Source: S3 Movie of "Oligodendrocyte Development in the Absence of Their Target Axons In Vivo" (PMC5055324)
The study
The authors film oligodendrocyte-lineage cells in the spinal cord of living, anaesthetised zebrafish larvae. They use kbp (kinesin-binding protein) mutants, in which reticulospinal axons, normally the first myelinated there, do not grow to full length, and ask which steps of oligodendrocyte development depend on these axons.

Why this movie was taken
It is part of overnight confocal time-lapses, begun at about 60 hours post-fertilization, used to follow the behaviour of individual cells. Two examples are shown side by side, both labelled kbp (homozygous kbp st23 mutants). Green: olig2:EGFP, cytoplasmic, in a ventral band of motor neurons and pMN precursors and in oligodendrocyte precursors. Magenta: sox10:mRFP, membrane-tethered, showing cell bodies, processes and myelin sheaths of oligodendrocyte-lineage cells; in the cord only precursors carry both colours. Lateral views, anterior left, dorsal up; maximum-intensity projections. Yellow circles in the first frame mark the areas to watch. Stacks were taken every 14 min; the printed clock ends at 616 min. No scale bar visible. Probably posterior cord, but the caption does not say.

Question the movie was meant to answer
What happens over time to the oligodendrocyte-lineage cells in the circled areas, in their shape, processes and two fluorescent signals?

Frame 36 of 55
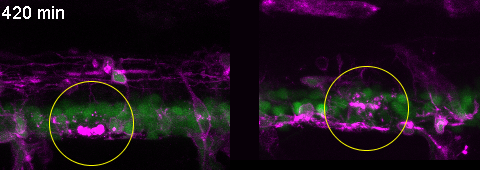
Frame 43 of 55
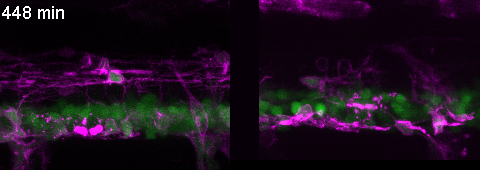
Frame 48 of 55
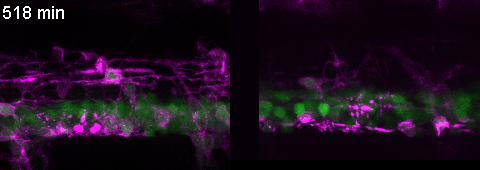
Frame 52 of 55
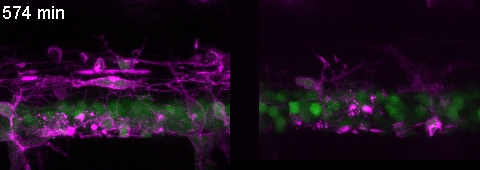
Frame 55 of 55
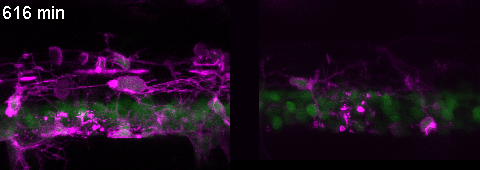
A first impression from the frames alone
Soma-sized mRFP crescents form and persist beside straight sheath-like segments. Seen: curved mRFP profiles about one soma across appear from about 504-560 min and last to 616 min. One caps a faint round cell body, while straight segments ventral to them stay in place. Established: kif1bp mutants, with too few axons for their oligodendrocytes, are reported to myelinate neuronal cell bodies (PMC5912901). Inference: these may be the first hours of misdirected wrapping, made in the same neighbourhood and time as axonal sheaths. That would mean wrapping a soma does not wait until axonal targets are used up. Alternatives are mRFP-expressing cells coming into view, or membrane of newly arrived precursors.

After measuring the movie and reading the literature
Glial membrane caps one nerve-cord cell body
In one zebrafish mutant with fewer axons to myelinate, membrane builds up into a lasting cap on one round cell beside straight sheaths; it looks like the early mis-wrapping of cell bodies that the same lab reported in this mutant two years later, but the cells' identities are untested here.

Oligodendrocytes normally wrap axons and leave cell bodies alone. The first reader noticed curved, soma-sized mRFP profiles in the dorsal tract late in this kbp mutant movie and asked whether they are the first hours of cell-body wrapping.

First, what could not be tested: there is no neuronal marker, no optical sections, no traceable parent cell and no matched wild type. The cause is therefore open, and the count is one measured cap in one fish.

That cap is real. A faint, even disc is present before 490 min. A bright edge then appears on its posterior side, extends over the top and remains as an open cup. The interior stays at 16-22 units while the rim rises from about 20 to 62-80, and it persists for 154 min. Moving the measuring centre by two pixels leaves the rim rise intact, although the arc angle, a median of 140-220 degrees, is sensitive to that choice. A second disc in the same frames stays at 0-45 degrees. The cap carries no EGFP, unlike the migrant precursor nearby. A second crescent is visible, starting as a bar near 350 min, but my measure of it failed. Two other curved profiles are the outlines of EGFP-positive cells. The straight sheath-like segment was bright by 280 min and stays in place.

The best reading is glial membrane spreading over a neighbouring cell, at about 0.65. A polarised brightening of the disc's own mRFP membrane, or a cap drifting into depth, remains possible. Large dorsal axons are normal in this mutant, so missing local axons is not a simple cause.

It does not repeat independently. S2 is the same fish, the second mutant example has no lasting cap, and the wild-type movie has too few mature dorsal sheaths to be a proper control.

The source paper shows the crescents, unmarked, in the 588' still of Fig 9C, and none of the text passages or other figures I opened mentions them. The biological conclusion is already in print: the same group's 2018 paper on this mutant reports cell-body wrapping with neuronal markers and electron microscopy and states that it is concomitant with normal sheath formation, from time-lapses with the same reporters. A 2019 Neurofascin paper gives the same timing and describes processes becoming sheets over cell bodies. The reader's inference thus agrees with published work, but this movie alone could not prove it. What is left is one well-resolved example in footage published before the phenomenon was described.

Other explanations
1) Own membrane of an mRFP+ cell, brightening on one side (0.18). For: the disc itself is mRFP+; the WT ring cell read 170 deg at frame 1 because of a bright spot. Against: the WT ring is a closed outline (0-45 deg at frames 40-64), whereas the cap is open and appears late.
2) Cap or cell drifting into the imaged depth (0.10). For: the disc fades in at frames 36-45. Against: interior flat while the rim triples, control disc unchanged. A cap at another depth is not excluded.
3) Transient contact or precursor membrane (0.07). For: two nearby profiles are precursor or resident-cell outlines. Against: EGFP 0.2-1.3 in caps 1 and 2 versus 58-60 in the migrant, and cap 1 lasts 154 min.
4) Debris or engulfment after the ventral cell's death: low; smooth arcs in the dorsal tract, away from the puncta.

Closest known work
Nearest: PMC5912901 (Almeida 2018; opened). Same lab, same kif1bp st23 mutant, time-lapses with the same two reporters acquired as in the source paper. States that cell-body wrapping occurs concomitantly with normal sheaths (Movie S2, which I could not view); neuronal marker and EM; 78 profiles in 11 mutants vs 13 in 10 WT at 4 dpf. Left as new here: only one example in earlier-published footage, with a rim growth course.
PMC6912162 (2019; opened): nfascb-depleted fish wrap cell bodies in the same critical period as axons, an exploratory process becoming a sheet-like protrusion over the soma; different cause.
PMC9929266 (2023; opened): domoic acid, lost reticulospinal targets, sox10:mRFP circular profiles around neuronal membranes at 5 dpf; a later, single time point.
PMC6805957 (abstract only): myelin around somata when adhesion systems are lost.

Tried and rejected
S2 as a replicate: same fish. All curved profiles as caps: two are EGFP+ cells' own outlines. Wild type as a clean negative: few mature dorsal sheaths. Second S3 example as a repeat: no lasting cap; it is not visibly part of S1 or S2 (best match 0.61). Duplicate frames: only in the title and circle holds. Automatic shape tracking of cap 2: failed, locked on to the sheath. Arc measure limits: 170 deg on a WT ring cell at frame 1 and strong dependence on centre; the rim-to-interior rise is the sturdier number.

